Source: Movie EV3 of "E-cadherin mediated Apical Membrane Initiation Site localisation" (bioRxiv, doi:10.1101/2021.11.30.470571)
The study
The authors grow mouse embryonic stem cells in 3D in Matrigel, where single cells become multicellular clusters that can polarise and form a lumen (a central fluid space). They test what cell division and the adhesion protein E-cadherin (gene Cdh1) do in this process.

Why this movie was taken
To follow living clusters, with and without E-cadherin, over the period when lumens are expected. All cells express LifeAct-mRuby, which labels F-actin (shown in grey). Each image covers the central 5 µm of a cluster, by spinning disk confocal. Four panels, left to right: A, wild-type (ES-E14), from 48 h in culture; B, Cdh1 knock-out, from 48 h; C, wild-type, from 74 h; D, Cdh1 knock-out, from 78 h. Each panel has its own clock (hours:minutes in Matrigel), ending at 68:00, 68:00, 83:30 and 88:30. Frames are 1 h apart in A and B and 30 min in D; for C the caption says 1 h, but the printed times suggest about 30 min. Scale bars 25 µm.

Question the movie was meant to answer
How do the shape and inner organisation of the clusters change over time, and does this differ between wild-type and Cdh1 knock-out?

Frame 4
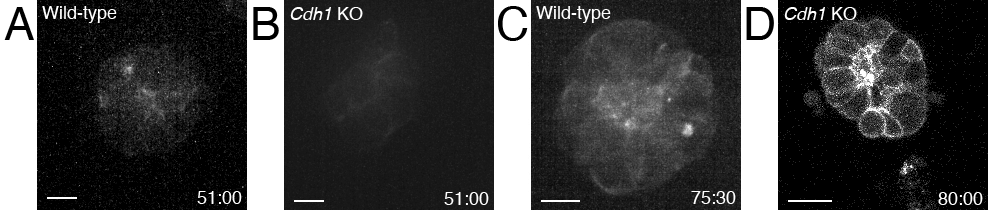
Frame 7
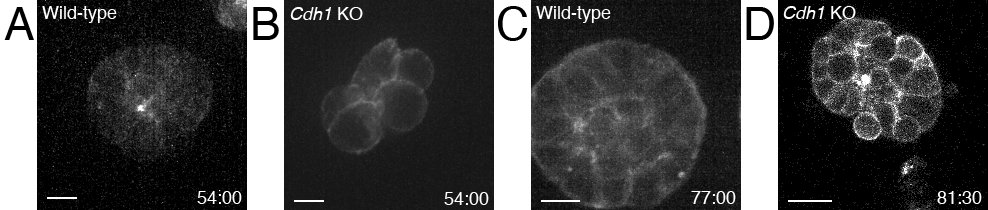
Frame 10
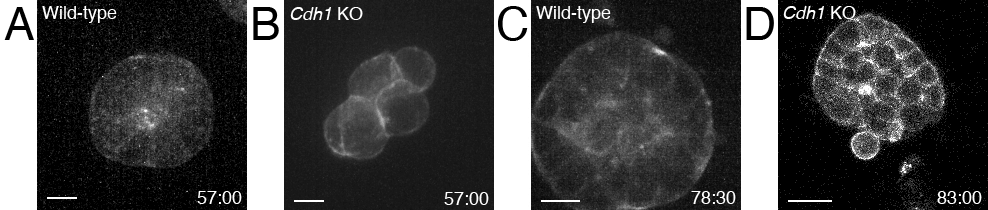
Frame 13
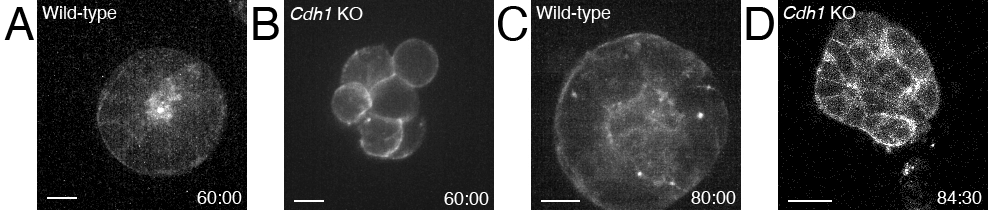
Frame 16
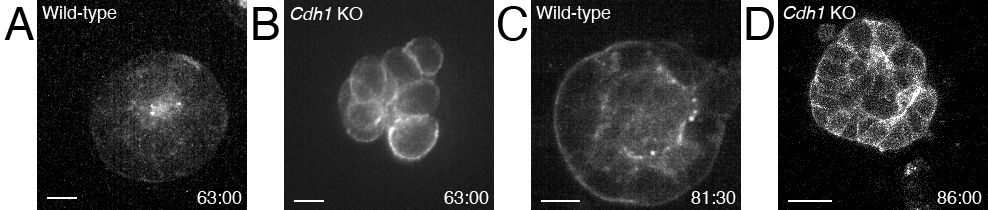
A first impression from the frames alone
A compact actin focus disappears about an hour before a space opens near the same place, so hollowing competes with fold closure. Seen: a compact inner focus is present at 81:00 to 81:30, dims at 82:00, and is back at 82:30 to 83:00. It breaks up by about 84:00 to 84:30, and a dark central space appears at 85:00 close to that site. The debris below the cluster hardly moves, so stage drift is unlikely to create the match. Known: in wild-type clusters a central apical site normally precedes hollowing. Inference: the earlier notes favour sealing of a cleft, but focus, then dispersal, then cavity is also the order expected if knock-out cells build an apical initiation site and hollow there. The notch could close independently. The two routes could also coexist and merge.

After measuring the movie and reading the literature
Actin spot overlies an already open cup
In the one filmed mouse stem-cell cluster lacking E-cadherin, a bright inner actin spot fades before a dark central space appears, but the authors' 3D renderings show a cavity at that place hours earlier, open to the outside, so the order fits a closing cup better than a new hollow.

Two decisive tests cannot be run here: the depth of the actin spot, and whether the space connects to the outside between 83:00 and 85:00. Both need the raw stack or a fluid tracer. Everything below concerns one cluster.

The spot is real. In panel D it is the brightest inner peak at 81:00-81:30, dips at 82:00, returns at 82:30-83:00 and falls at 83:30. Debris below the cluster hardly moves, so stage drift is not the cause. A much larger bright inner patch is present from 78:00 and shrinks until 81:00, so the spot does not look like a fresh nucleation site. A dark patch follows at 85:00, but it is consistently among the two darkest inner places only from 86:00. It lies 22-30 px from the spot, a nearness that 12-34% of inner positions would match, depending on the reference points. The order is confirmed, the place only loosely.

The strongest evidence against new hollowing is the authors' 3D rendering, apparently of this cluster. A cavity is present at 3 of 3 rendered times: narrow-necked at 78:00, plainly open to the outside at '81:30', closed at 85:00. Aligned by landmarks, '81:30' fits movie time 82:30 (rms 1.0 px, against 7.0 at 81:30), when the spot is strong. The positions of the spot and of the later space lie within the projected cavity at all three times at the best fits. This inclusion alone is weak: 23-42% of inner points also lie inside. What carries the argument is that an open cavity existed before the spot was lost.

Measurements against my reading are these. The spot lies 13 px inside the cavity outline, not on its edge, so it could be lining on the roof or floor, or a body within the cavity. The slab shows cell profiles inside that outline. Outlines were read by eye from smoothed renderings. Fixed data also show a few knock-out clusters already closed at 48 h, so other clusters might not pass through a cup.

I conclude that closure of an existing cup is the best reading (about 70%); the nature of the spot is unresolved. Closure followed by reopening of a pressed-shut pocket remains possible (about 12%).

The paper reports closure in 3/3 movies and says parallel hollowing could not be fully excluded; the published version, the nearest known paper, repeats this. Wild-type rosettes hollow after gathering central actin, and MDCK sheets form lumens by folding. Only the description of this spot is left as new. No other movie tests repetition.

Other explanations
1. Primary hollowing at an apical initiation site, about 8%. For: order of focus, dispersal, space; central LifeAct signal in the few knock-out clusters of Appendix Fig S4. Against: cavity rendered before the focus goes, and open; the focus follows a larger patch; place match no better than 12-34%. Knock-out PAR-3 centres are reported as mostly lost at 24 h (Fig 3B, D), though that is a much earlier stage.
2. Closure, near-obliteration, then reopening of the sealed pocket, about 12%. For: packed profiles in the slab at 83:30-84:30, then a dark area that becomes distinct from 86:00. Against: the slab may simply miss the cavity; 0 of 3 renderings sample the interval.
3. The dark patch is unrelated to the cup, for example a cell interior at 85:00-85:30 or another plane, about 10%.
Separately, about the focus only (not exclusive of the above): a dying or extruded cell or debris in the cavity, perhaps 25%, raised because the focus lies 13 px inside the outline and the 85:00 projection shows bright round bodies near the cavity; one channel cannot tell. Out-of-plane cell movement probably explains the one-frame dip at 82:00; stage drift is excluded.

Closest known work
Nearest: PMC9753465 (opened in part), the published version of this study: same clusters, same closure claim, same caveat about parallel hollowing. Left as new: only the description of one actin spot and its timing in one cluster.
PMC3991392 (opened in part): mouse epiblast and ES rosettes gather apical F-actin centrally, then hollow; same order, but E-cadherin is present.
PMC4149355 (opened in part): MDCK sheets fold to make a lumen with actomyosin at leading edges; same idea of folding, different cells and setting.
PMC3925315 (abstract only): cadherin-null embryoid bodies, about sorting, not cavities.

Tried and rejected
Hull matching of EV4 silhouettes gave near-equal overlaps for several orientations (best IoU 0.91-0.95) and was dropped; a finer fit returned nothing. Thresholded dark-area growth leaked into the background in some frames. Landmark registration replaced these. The claim that the focus is the cavity lining was weakened after a check put it 13 px inside the outline. Stage drift rejected.

